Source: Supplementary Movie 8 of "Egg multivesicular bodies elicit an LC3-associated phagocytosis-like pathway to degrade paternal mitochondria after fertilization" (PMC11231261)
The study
The authors film fertilized Drosophila melanogaster eggs to ask what happens to the father's mitochondria after the sperm enters. The fly sperm tail is about 1.8 mm long and contains one long mitochondrion, the mitochondrial derivative (MD), running along its whole length beside the axoneme. The whole tail enters the egg.

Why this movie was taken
It is the control, in an otherwise wild-type background, for a companion movie of eggs with maternal rubicon knockdown. The mother supplies mCherry-Atg8a, a tagged autophagy protein (Atg8/LC3 family); the father supplies sperm whose MD carries DJ-GFP. Live spinning-disc confocal imaging of the anterior region of one egg, collected soon after laying. Left panel: MD (shown in magenta) with Atg8a (grey/white); right panel: Atg8a alone. The dashed curve appears to trace the egg outline. The printed clock (hh:mm:ss) runs from 0:00:00 to 1:29:58. A scale bar is drawn, but its length is not given in the text available.

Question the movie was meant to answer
How do the Atg8a signal and the MD signal behave over time, and does Atg8a change its position relative to the sperm tail, and if so when and where?

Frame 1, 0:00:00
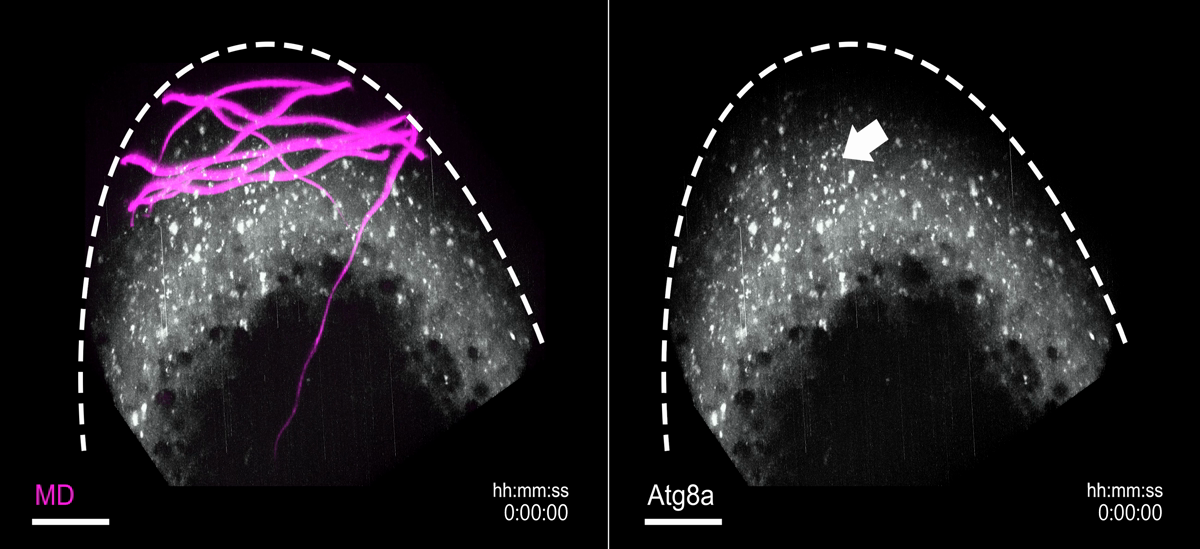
The fertilized egg has taken in the entire sperm tail and still holds the father's mitochondrial derivative as long, apparently intact strands. DJ-GFP marks smooth, largely unbroken loops folded beneath the anterior end, where fly sperm enter through the micropyle, with one stretch running back into the egg interior.

The egg must dispose of this giant mitochondrion, as most animals do with paternal mitochondria. Earlier fly work showed that maternal endocytic vesicles, including multivesicular bodies, gather on the tail, and that ubiquitin and autophagy proteins take part in its destruction. Atg8a is a small protein that is coupled to lipids on autophagosomes and, in LC3-associated phagocytosis, on single membranes, a route that depends on Rubicon. This control egg has normal Rubicon, so it shows whether and when maternal Atg8a moves onto the tail.

For now, the egg holds its Atg8a as a diffuse cytoplasmic pool plus many bright puncta, probably Atg8a-bearing vesicles or protein clusters, scattered through the peripheral cytoplasm. Some puncta overlap the tail, but Atg8a alone traces no tail-shaped line, so overlap could be chance superposition in depth. The dark centre may reflect yolk and poor light penetration rather than absence of Atg8a. Extensive recruitment has therefore not visibly begun.

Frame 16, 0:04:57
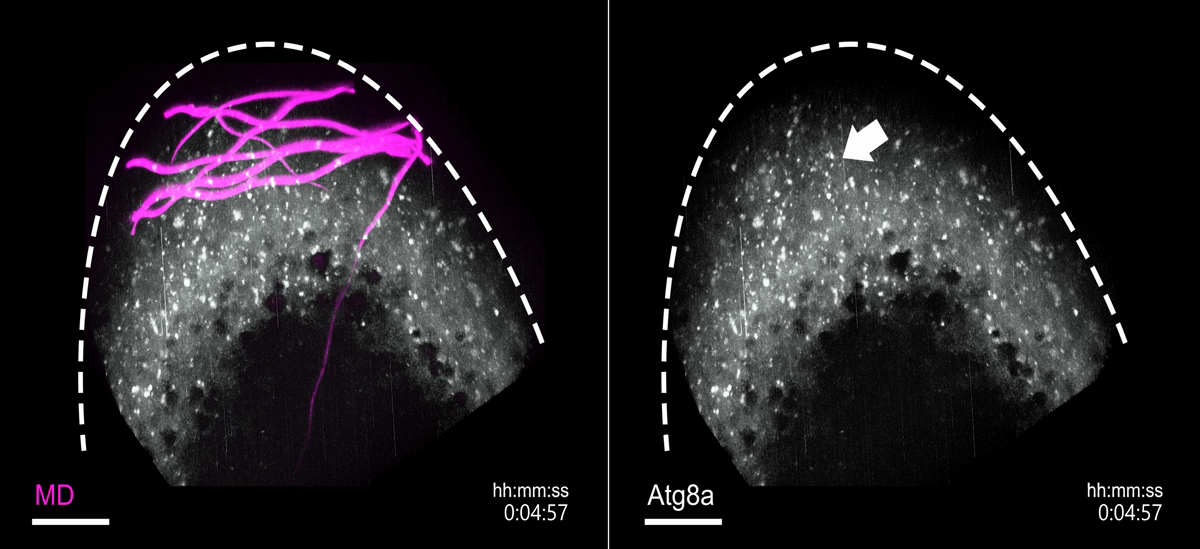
The egg is gently moving its contents, but it has not visibly begun to break down or coat the paternal mitochondrion. The mitochondrial derivative keeps its smooth strands and its overall folding pattern. Its loops have shifted and drawn slightly closer in places, and the stretch running into the interior has bent sideways, as expected of a flexible filament carried by cytoplasmic flow or slow egg contractions.

That inner stretch is dimmer in its deepest part, but it remains continuous and has also moved, so sinking behind light-scattering yolk is a likelier explanation than local loss of DJ-GFP.

The maternal Atg8a puncta have rearranged throughout the peripheral cytoplasm, so they are probably mobile or carried along with it. A few dots overlie the strands, including the inner stretch, yet Atg8a alone still draws no line along the tail. Sparse early contacts are possible, but widespread recruitment is not evident.

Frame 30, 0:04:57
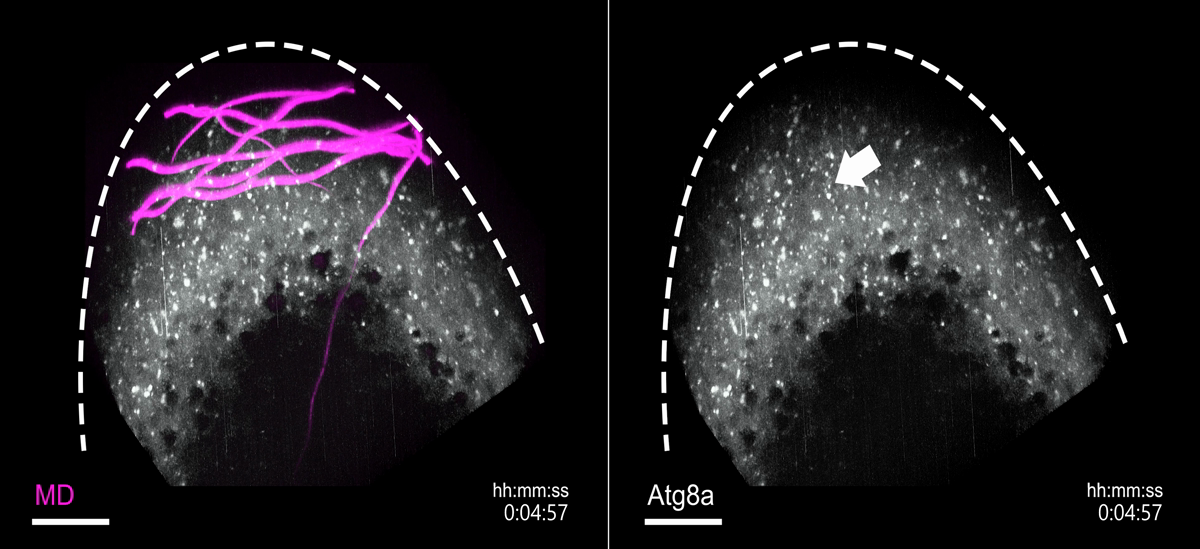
The egg has no new biology to show here: the clock stays at 0:04:57 and both the paternal mitochondrion and every Atg8a punctum hold exactly the same positions, so the movie is paused while the authors' arrow moves over the Atg8a panel. This stillness says nothing about how stable or mobile the vesicles are.

The arrow draws attention to discrete Atg8a puncta in the anterior cytoplasm, at positions that coincide with folded strands of the mitochondrial derivative in the merged view. These are probably maternal vesicles or autophagic structures present before any visible attack on the tail. At this moment they look much like puncta away from the strands, and Atg8a still forms no continuous line along them. The pause therefore serves as a baseline: Atg8a is dispersed and punctate, against which later enrichment on the tail can be judged. Whether the marked puncta actually touch the tail cannot be settled from overlap alone.

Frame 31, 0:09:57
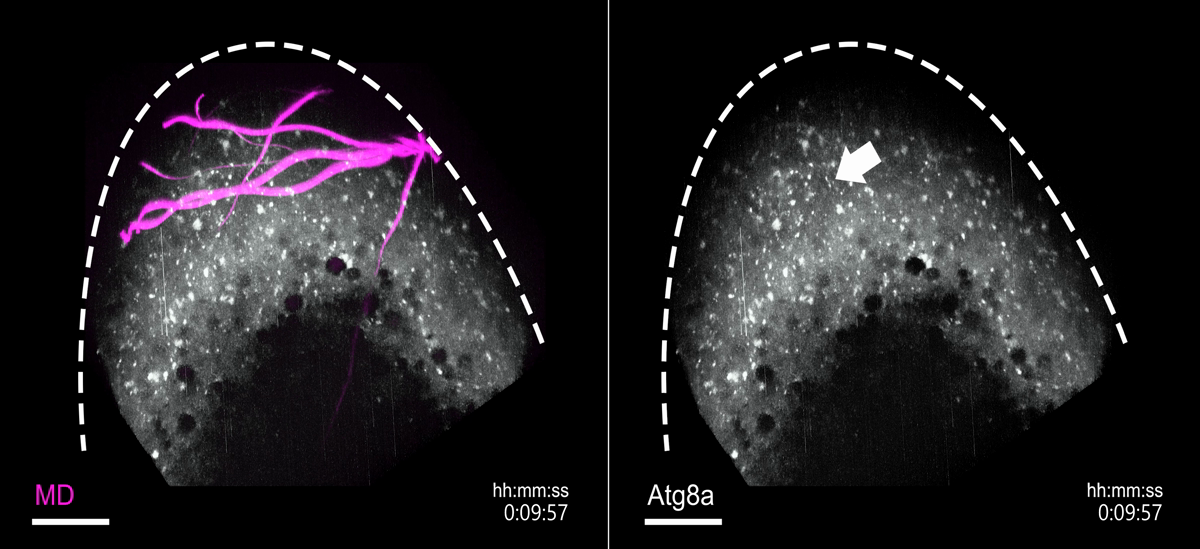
The egg has lost sight of a good part of the paternal mitochondrion within five minutes, while still refolding what remains. The visible length of the mitochondrial derivative has fallen by roughly a quarter, and the strands are on average slightly narrower rather than gathered into thicker bundles. Several loops are gone and one strand now crosses the others steeply. The surviving strands stay smooth and bright. The dark, round bodies at the yolk border, probably yolk granules, have shifted too, so cytoplasmic movement may have tilted some tail out of the imaged depth; early local loss of DJ-GFP is the alternative, and this view cannot separate them.

Some strands now taper out, and the inner stretch fades to a gap beside the yolk before reappearing deeper. Tilting or shading by yolk could explain this, though a break cannot be excluded.

Maternal Atg8a remains mostly in dispersed puncta. A faint, short, hazy band does run along the upper strand beside the base of a small hook, where neighbouring lengths of the same bright strand show none. This could be the first local Atg8a on the tail, but it is weak and close to free puncta.

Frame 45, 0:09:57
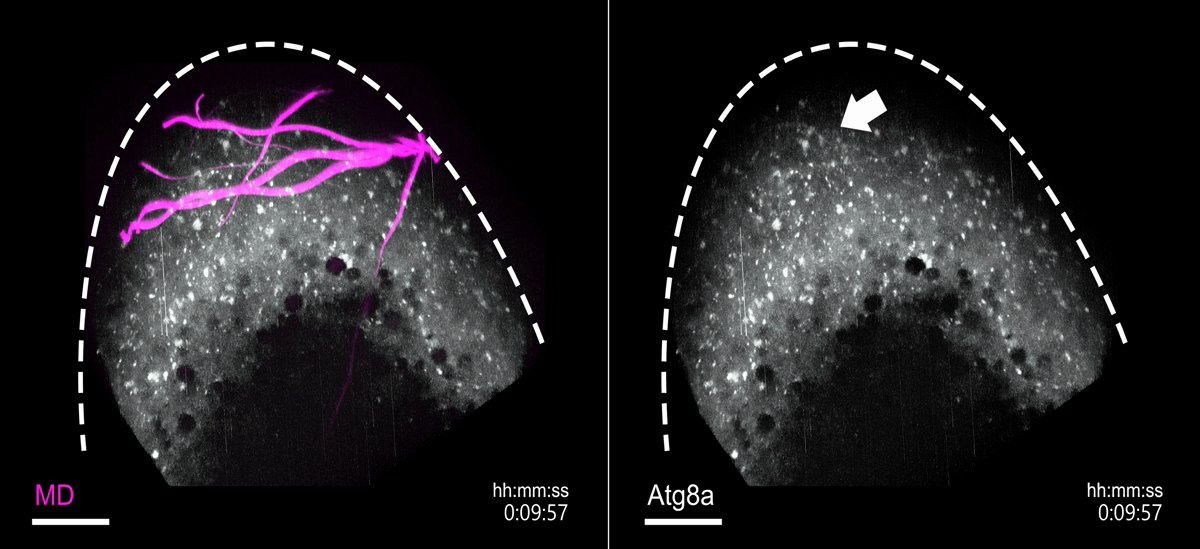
The egg shows no new biology here: the clock stays at 0:09:57, and the paternal mitochondrion, the Atg8a puncta and the yolk bodies all hold their positions while the authors' arrow moves toward the anterior. The pause tells us nothing about how long Atg8a remains on any structure.

The arrow leads from the cytoplasm around the lower bundle of the mitochondrial derivative up to the upper strand, and stops close to the faint Atg8a band that lies along this strand beside the small hook. The band follows the strand for only a short way, and equally bright lengths on either side lack it, so bleed-through of DJ-GFP is unlikely. Maternal Atg8a may therefore be docking at one site first. However, nearby cytoplasm holds similar scattered dots over a diffuse pool, so chance alignment of a few vesicles remains possible. Extensive coating of the tail is not evident.

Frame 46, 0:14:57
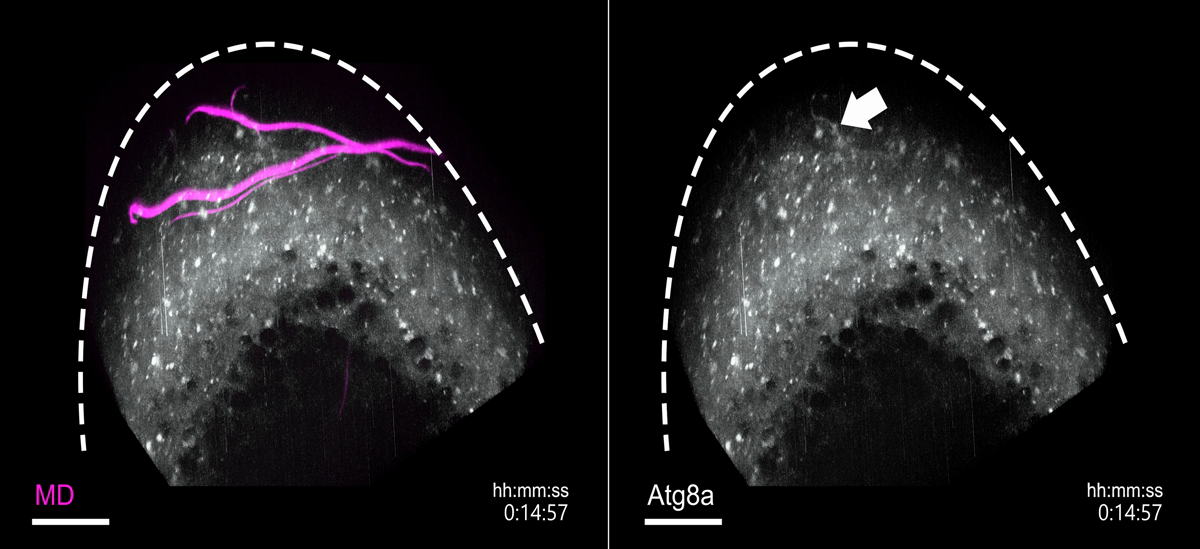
The egg has now placed maternal Atg8a along a short stretch of the paternal tail. Beside the arrow, Atg8a alone forms a faint curved line matching the small hook and adjoining part of the upper strand, much clearer than the hazy band five minutes ago. It is local: the far brighter lower bundle has no matching line, which argues against DJ-GFP bleed-through. Coupling of Atg8a to membranes already wrapped around the tail, or docking of small Atg8a vesicles, could produce it; this view cannot separate them.

The paternal mitochondrion is also disappearing from view. The visible strand length has dropped by more than a third, with the steeply crossing strand and the shallow inner stretch gone, and the hook, if it is the same hook as before, shows only about half its earlier DJ-GFP. Yolk bodies have rearranged, so movement out of the imaged depth may account for some of this. But fading of a stretch still in view, now marked by Atg8a, also fits early quenching or digestion of mitochondrial content. Most Atg8a remains in dispersed puncta.

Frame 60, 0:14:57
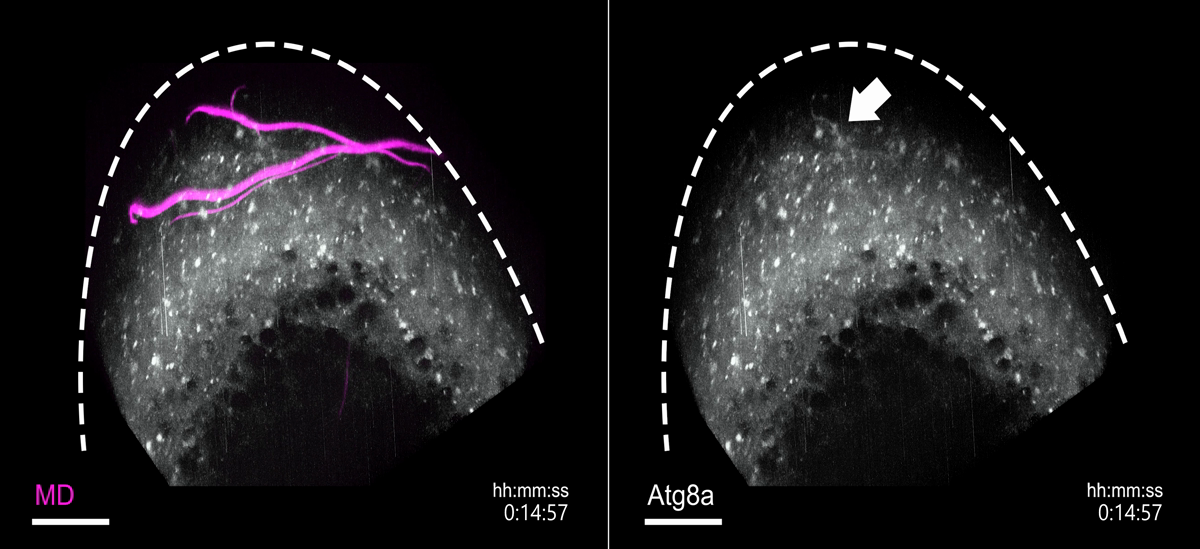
The egg shows no new biology here: the clock stays at 0:14:57, and the mitochondrial derivative and Atg8a puncta hold still while the authors' arrow moves slightly. The persistence of the Atg8a line therefore cannot count as stable binding.

The held view does refine where Atg8a sits. The line follows the thin hook of the paternal mitochondrion, runs on for a short way along the upper strand, and ends in a brighter patch on the strand's far side. A tiny stub of DJ-GFP emerges there too, so the marked structure is probably one thin stretch of tail crossing the thicker strand, rather than the thicker strand itself. The brighter lengths of that strand on either side carry no clear Atg8a line, which further weakens bleed-through as an explanation. The egg has thus probably marked one short stretch rather than the whole tail at once. The patch could still include maternal vesicles gathering nearby. DJ-GFP on the hook is dim but continuous, so Atg8a appears there without visible breakage of the mitochondrion.

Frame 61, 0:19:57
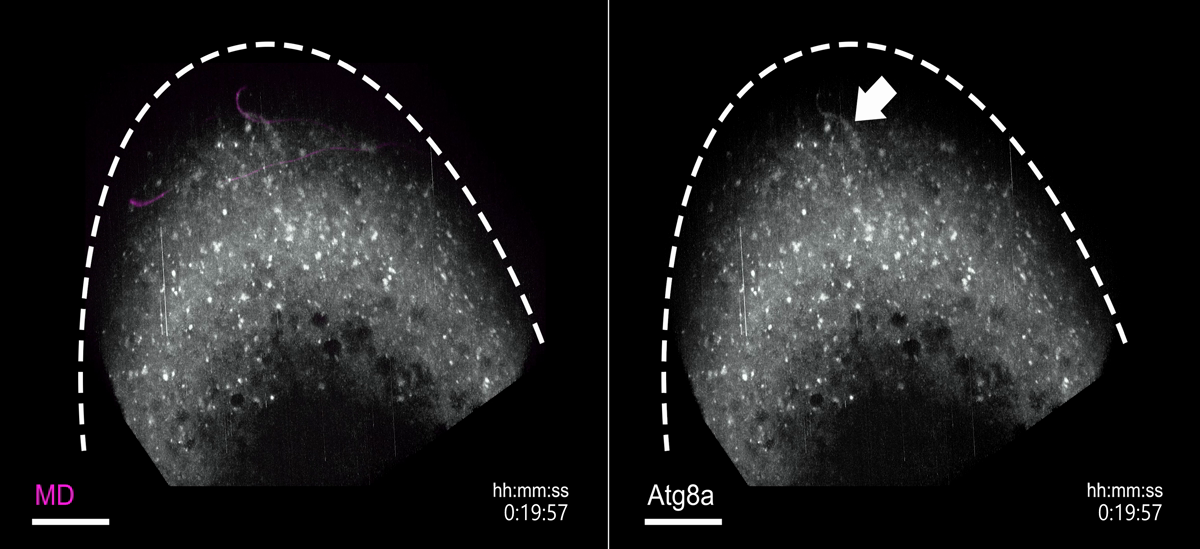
The egg has lost more than nine tenths of its visible DJ-GFP within five minutes, probably in large part by loss from the paternal mitochondrion itself. The thick strands have not wandered off: thin, sharp remnants lie close to the courses of the upper and lower strands, at roughly a tenth of their former brightness, beside a short stub. A strand leaving the imaged depth would more likely blur or change course, although the yolk border has rearranged and a depth change may contribute. In other wild-type eggs from this study, the tail likewise thins and fades within about 40 minutes. Bleaching alone should not act so unevenly: the hook has dimmed only about twofold.

Maternal Atg8a still traces a faint line along the hook and toward the arrow, where the hook now visibly curves into a thin strand. Unlike the pauses, this is five real minutes of persistence, favouring a lasting association over a chance encounter. The faded strands and the stub carry no clear Atg8a line, so a visible Atg8a coat does not simply predict where DJ-GFP is lost first. Elsewhere Atg8a remains in dispersed puncta.

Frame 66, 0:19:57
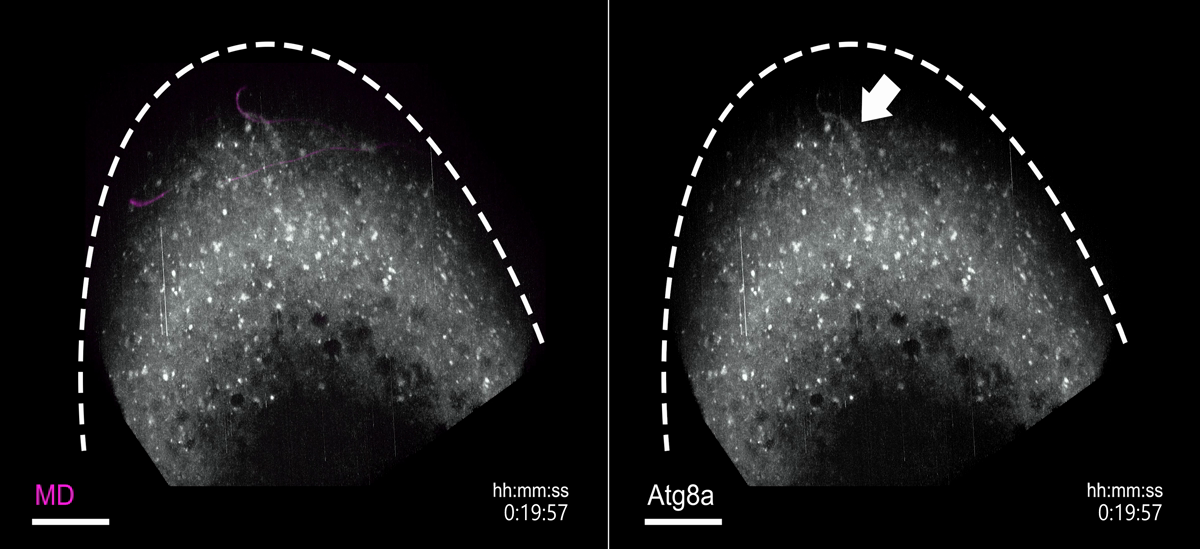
The egg shows no new biology here: the clock stays at 0:19:57, and the mitochondrial derivative and every Atg8a punctum hold still while the authors' arrow shifts slightly. The pause adds nothing to the five minutes of Atg8a persistence already seen.

The held view does show that maternal Atg8a is unevenly matched to DJ-GFP. Atg8a is faint along the bright hook and stronger at its base, near the arrow, where DJ-GFP is dimmer, which again argues against bleed-through, although the cytoplasmic background also rises there. Beyond the arrow, the Atg8a band seems to bend inward as a hazy streak, while the faint DJ-GFP strand continues sideways. The streak could be maternal vesicles gathering beside the tail, or Atg8a-bearing membrane on a stretch whose DJ-GFP is weak or out of focus. A still view cannot separate these, so loss of paternal mitochondrial content there remains a guess.

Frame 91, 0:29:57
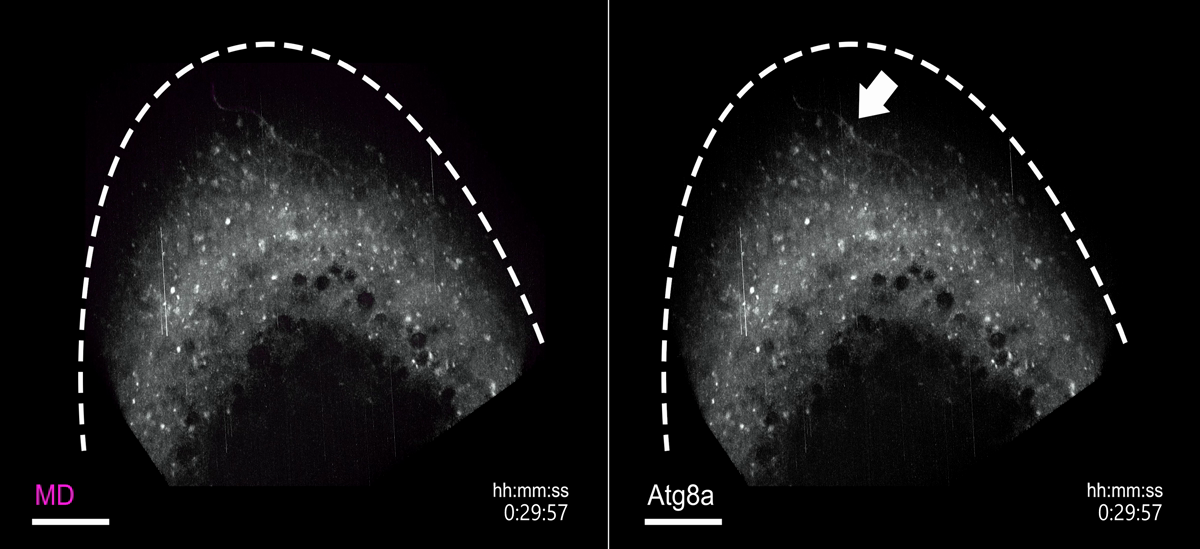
The egg now carries maternal Atg8a along a much longer stretch of the paternal tail, while DJ-GFP there fades. By 0:24:57 the side stub and lower strand had gone and the hook had dimmed again; over these ten minutes its DJ-GFP has fallen by more than half, to little above background. Now Atg8a runs as a thin, nearly continuous line from the hook, through a brighter spot beside the arrow, and on in a long curve into the cytoplasm. An Atg8a line without matching DJ-GFP rules out bleed-through.

Because the hook's Atg8a line remains visible, a depth change alone does not explain its DJ-GFP loss. Acid quenching or digestion inside Atg8a-marked membranes is plausible. Bleaching could contribute, but the companion egg with maternal rubicon knockdown, also sampled every five minutes, keeps bright DJ-GFP strands for over an hour, so it is unlikely to be the main cause. The earlier hazy streak was probably part of this line rather than separate vesicles.

Bright Atg8a puncta are fewer and the yolk border has advanced anteriorly, so the egg is still rearranging. Some of the line's clarity may come from the darker surroundings, and movement of puncta onto the tail is not shown.

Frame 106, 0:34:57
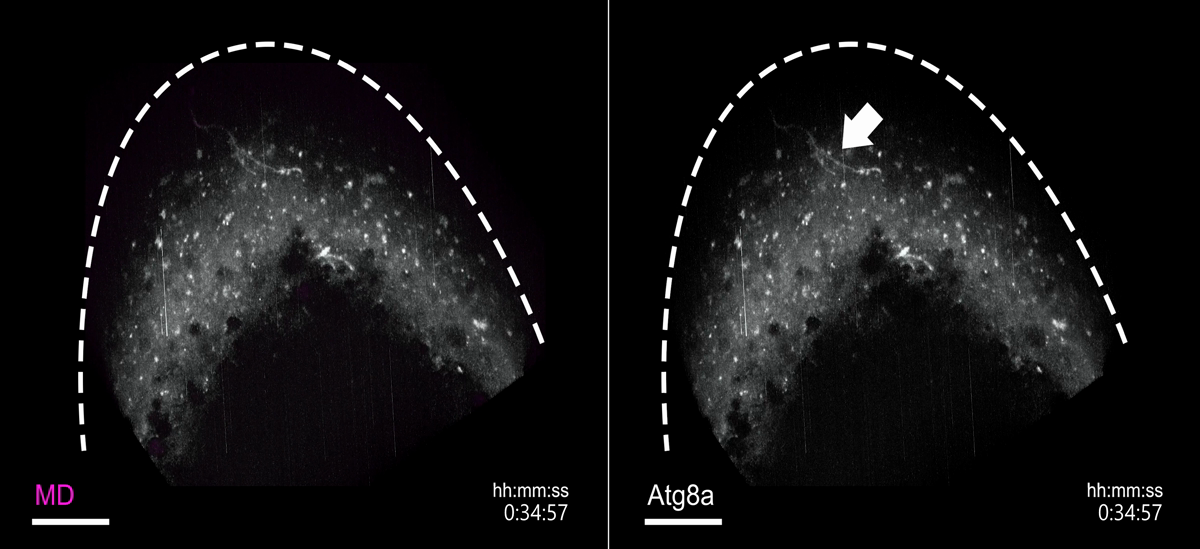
The egg has built up more maternal Atg8a on parts of the paternal tail, while DJ-GFP is now barely detectable there. The Atg8a line still starts at the faint remains of the hook, but beside the arrow it separates into at least two closely spaced strands. One of these ends in a thick, bright, beaded stretch where only a dim curve ran five minutes ago. Such uneven Atg8a could mean coating that proceeds patch by patch, clustering of vesicles, or tail membrane buckling into clumps; focus may add to it.

A second, brighter branched Atg8a filament has appeared at the tip of the yolk border, far from the first. It is probably another coated part of the tail, since the mitochondrial derivative earlier ran into this interior, but without DJ-GFP its identity is inferred. The yolk has pushed anteriorly into a peak, so flow may have carried it into view already coated. Many Atg8a puncta remain off the tail, so recruitment has not visibly exhausted that pool.

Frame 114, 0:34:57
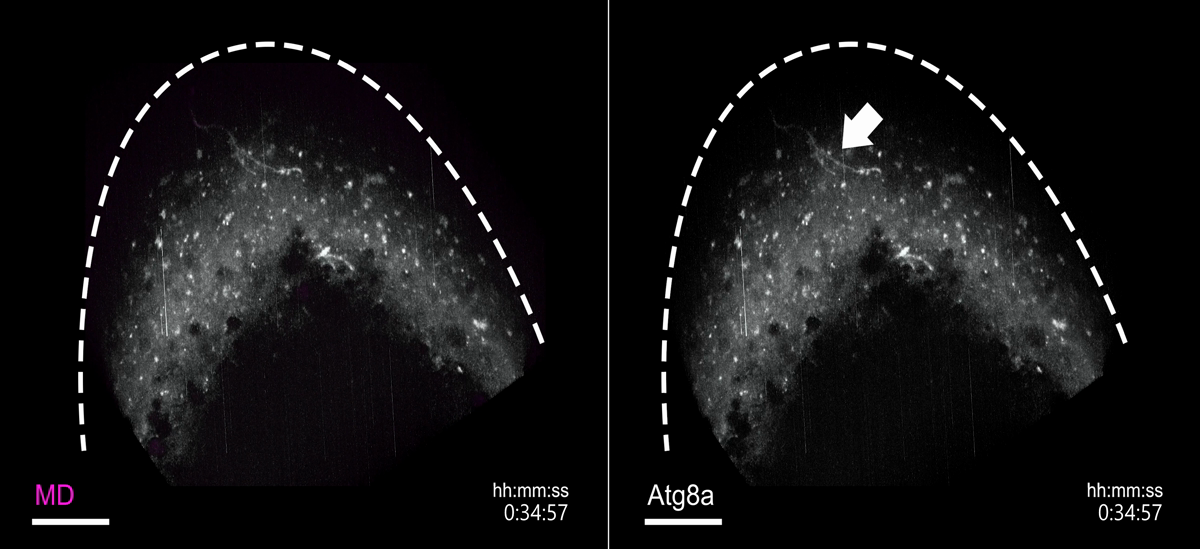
The egg shows no new biology here: the clock stays at 0:34:57, and both Atg8a-marked filaments and every punctum hold exactly still, so the pause says nothing about how stable the coat is.

The held view does show that maternal Atg8a is uneven along each filament. Near the arrow, the two strands are thin and faint where they lie close together, and one brightens into beads toward its free-looking end. At the yolk border, a short, thick, very bright block continues into a thinner curved strand. Such steps in brightness could reflect denser Atg8a-bearing membrane, folded or overlapping tail, or better focus. The visible ends may simply leave the imaged depth, so they are not evidence that the egg has cut the tail. The straight, nearly parallel lines elsewhere also cross the dark yolk and are probably imaging artefacts, not additional coated tail.

